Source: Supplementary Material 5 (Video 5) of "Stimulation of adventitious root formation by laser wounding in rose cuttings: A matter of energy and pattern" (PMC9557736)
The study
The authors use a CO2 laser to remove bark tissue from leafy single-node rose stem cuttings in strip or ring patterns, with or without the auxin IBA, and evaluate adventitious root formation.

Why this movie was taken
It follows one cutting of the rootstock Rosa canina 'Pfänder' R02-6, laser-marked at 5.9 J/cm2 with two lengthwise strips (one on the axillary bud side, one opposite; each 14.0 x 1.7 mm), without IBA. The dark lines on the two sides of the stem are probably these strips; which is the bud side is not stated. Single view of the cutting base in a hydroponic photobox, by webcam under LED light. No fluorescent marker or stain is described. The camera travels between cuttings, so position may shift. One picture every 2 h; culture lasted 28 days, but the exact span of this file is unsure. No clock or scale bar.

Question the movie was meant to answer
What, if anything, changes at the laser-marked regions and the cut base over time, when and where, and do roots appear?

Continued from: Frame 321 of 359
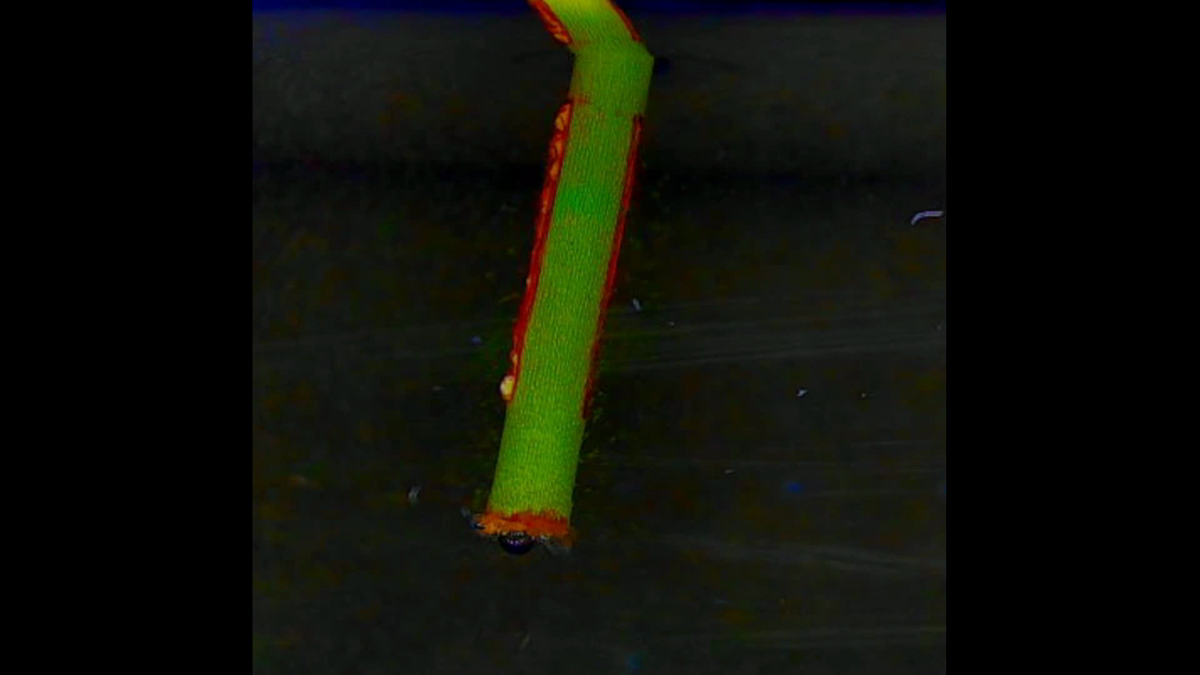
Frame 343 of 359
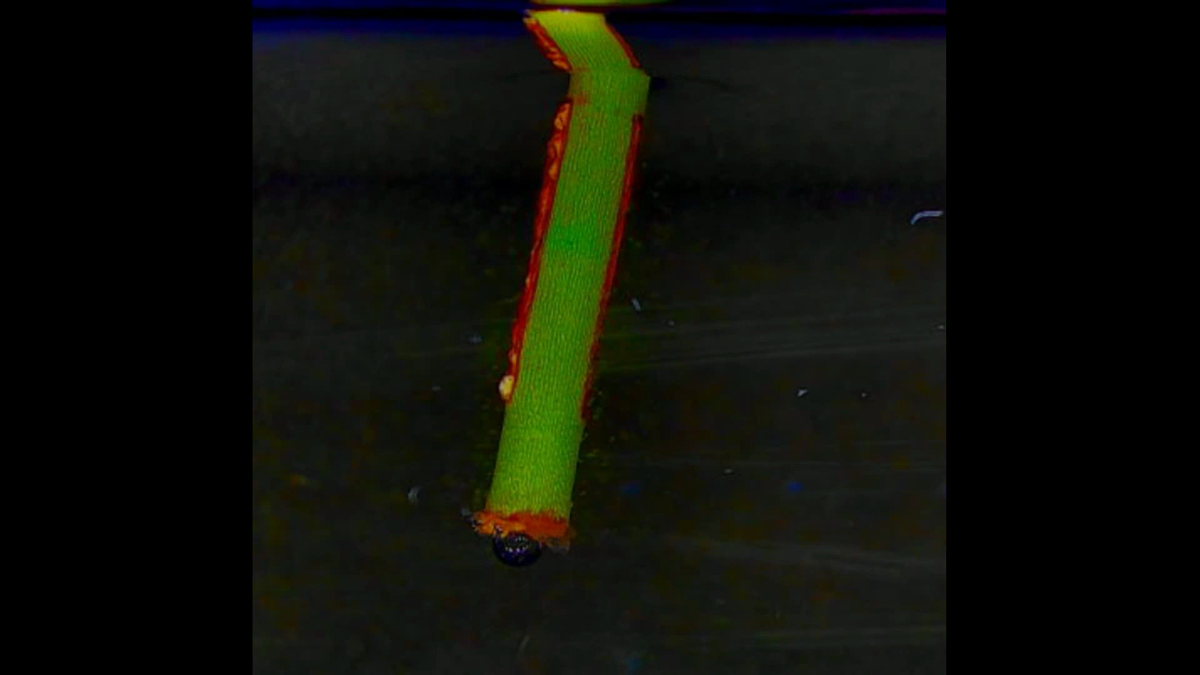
The cutting ends another 24 hours (nominally 14.8 to 15.8 days) without a root, and its wound tissue shows no resolvable growth. The probable callus at the lower end of the more reactive strip stays cream, round and tipless, and the leafward swellings stay dull orange without clearly enlarging. Slowed division would suit this, though a day is short and outlines alone cannot show division. The opposite strip bears no pale outgrowth, and the bark bridge stays firm and keeps its chlorophyll, so the stem probably still lives.

The gas bubble below the cut swells steadily, while the visible rim remains flared, ragged and fuzzy, with probable callus at one side but no root. Hidden primordia cannot be excluded.

The deep-green band slides down past fixed bark as the waterline falls, so it is not new chlorophyll. The lumpy edges above the bend move toward the real strips, which strengthens the reflection reading. Evaporation and leaf transpiration could both lower the water, so its fall does not prove uptake by the stem.

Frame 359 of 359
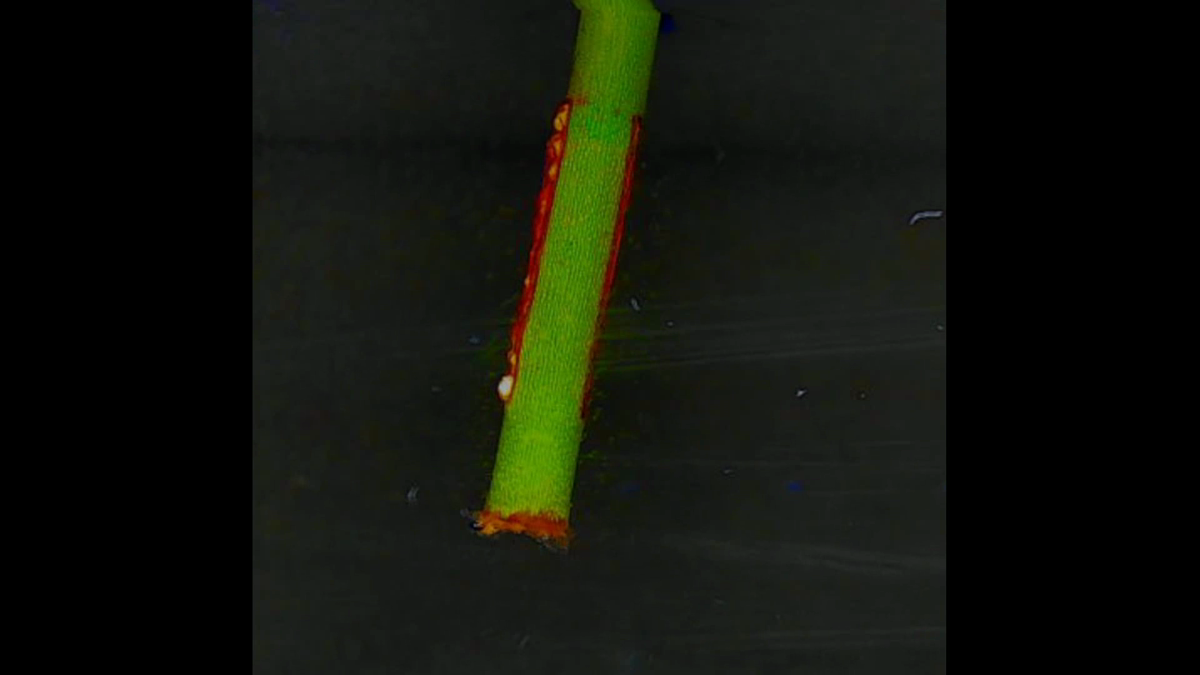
The cutting ends the movie without a visible root, and its wound tissue keeps its outlines over these last 18 hours (nominally 15.8 to 16.6 days). The probable callus at the lower end of the more reactive strip stays round and tipless, about 0.7 by 1.1 mm, and looks white again as soon as the lighting changes, so its cream tint was optical. The leafward swellings recover only in part and stay yellow-orange beside the white knob, so ageing with phenolic or suberised walls remains plausible there.

The deep-green band jumps leafward and the mirrored strips vanish from one picture to the next, so the solution was probably topped up, supporting the optical reading of both. The gas bubble shrinks at the same step and is gone about four hours later, probably through partial detachment or dissolving into fresh solution. It uncovers a ragged, flared rim with a cream to orange ledge, probably a little basal callus among browned tissue and fuzz; a small bead remains at one corner.

The bark bridge keeps its chlorophyll, so the stem probably survives. Without added IBA, regeneration here visibly reached only small areas of probable callus, along one strip and at part of the cut rim. Hidden primordia remain possible, and in this rootstock only 9 to 40% of cuttings had rooted even after 40 days (PMC11682910).

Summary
The cutting is cut off from its roots and must regenerate from surviving stem cells. In cuttings generally, leaf sugars and auxin move down the bark, and with wound signals they can push cambial-zone and phloem cells towards callus or root founder cells. The file holds 200 distinct pictures, most shown twice, so at one every two hours it spans about 16.6 days; the true span is unconfirmed. For about a day and a half, nothing changed outwardly. Between about 40 and 70 hours, one laser strip became lumpy, leafward end first, and a dark patch appeared abruptly beside that end, probably local cell death. Pale flecks lined the strip from about days 3.5 to 4, and a pale bead appeared at one corner of the cut rim by about day 4.75. Both enlarged: the fleck at the strip's lower end became a rounded knob by about day 8 and kept growing, more slowly after day 10, while the bead spread into a cream ledge along part of a flaring rim. Both are probably callus. The opposite strip changed little. Gas bubbles came and went below the cut from about day 7. The bark bridge kept its chlorophyll to the end, so the stem probably survived.

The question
The movie answers this partly. It shows an uneven response: one strip gains lumps by frame 64, pale flecks by frames 87–103 and a distinct knob by frames 166–174. If the strip is 14 mm long, the knob's visible area grows from about 0.2 mm² at frame 166 to 0.33 at frame 219, 0.4 at frame 256 and 0.5 at frame 359. The opposite strip only broadens slightly in its leafward half. The base responds too: a bead by frame 103, a cream ledge by frames 166–174, and a rim visibly wider than the stem by frame 359. Some of that edge is browned dead tissue and fuzz. Similar cream beads at the base of other cuttings in this series (files 6 and 7) grow into obvious callus, and roots later emerge there, which supports the callus reading; their treatments are not stated in the files. No visible root appears here. The movie cannot prove that the knob or ledge is callus, exclude hidden primordia or roots on the unseen side, or show what the laser contributed, because no unlasered cutting of this treatment is included.

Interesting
First, the two strips respond unequally. Differences in laser depth, cambial survival or supply from the bud could cause this; in this rootstock, auxin stays higher on the bud side (PMC11682910). The first strip also faces the camera more. The asymmetry is fairly certain, its cause unknown. Cross-sections and repeats with the bud side recorded could test it.

Second, the early dark lumps were largest at the leafward end, yet the most protruding pale knob formed at the strip's lower end, at about the time the cut rim below it began to respond. Auxin may flow around the strip, or more cambium may survive below. In this rootstock, laser strips did not change free auxin dynamics but raised auxin conjugates at the base (PMC11682910), so simple damming of auxin above the wound is not well supported. The position is clear, the mechanism a guess; auxin measurements at both ends could test it.

Third, the leafward lumps yellowed from about day 12 (frames 255–291), before the stem dimmed, and stayed yellow-orange when the light recovered, whereas the knob's cream tint came and went with the light. Ageing with phenolic build-up fits the lumps; a local light difference near the waterline is the alternative. Confidence is moderate; viability, phenolic and suberin staining of sections would help.

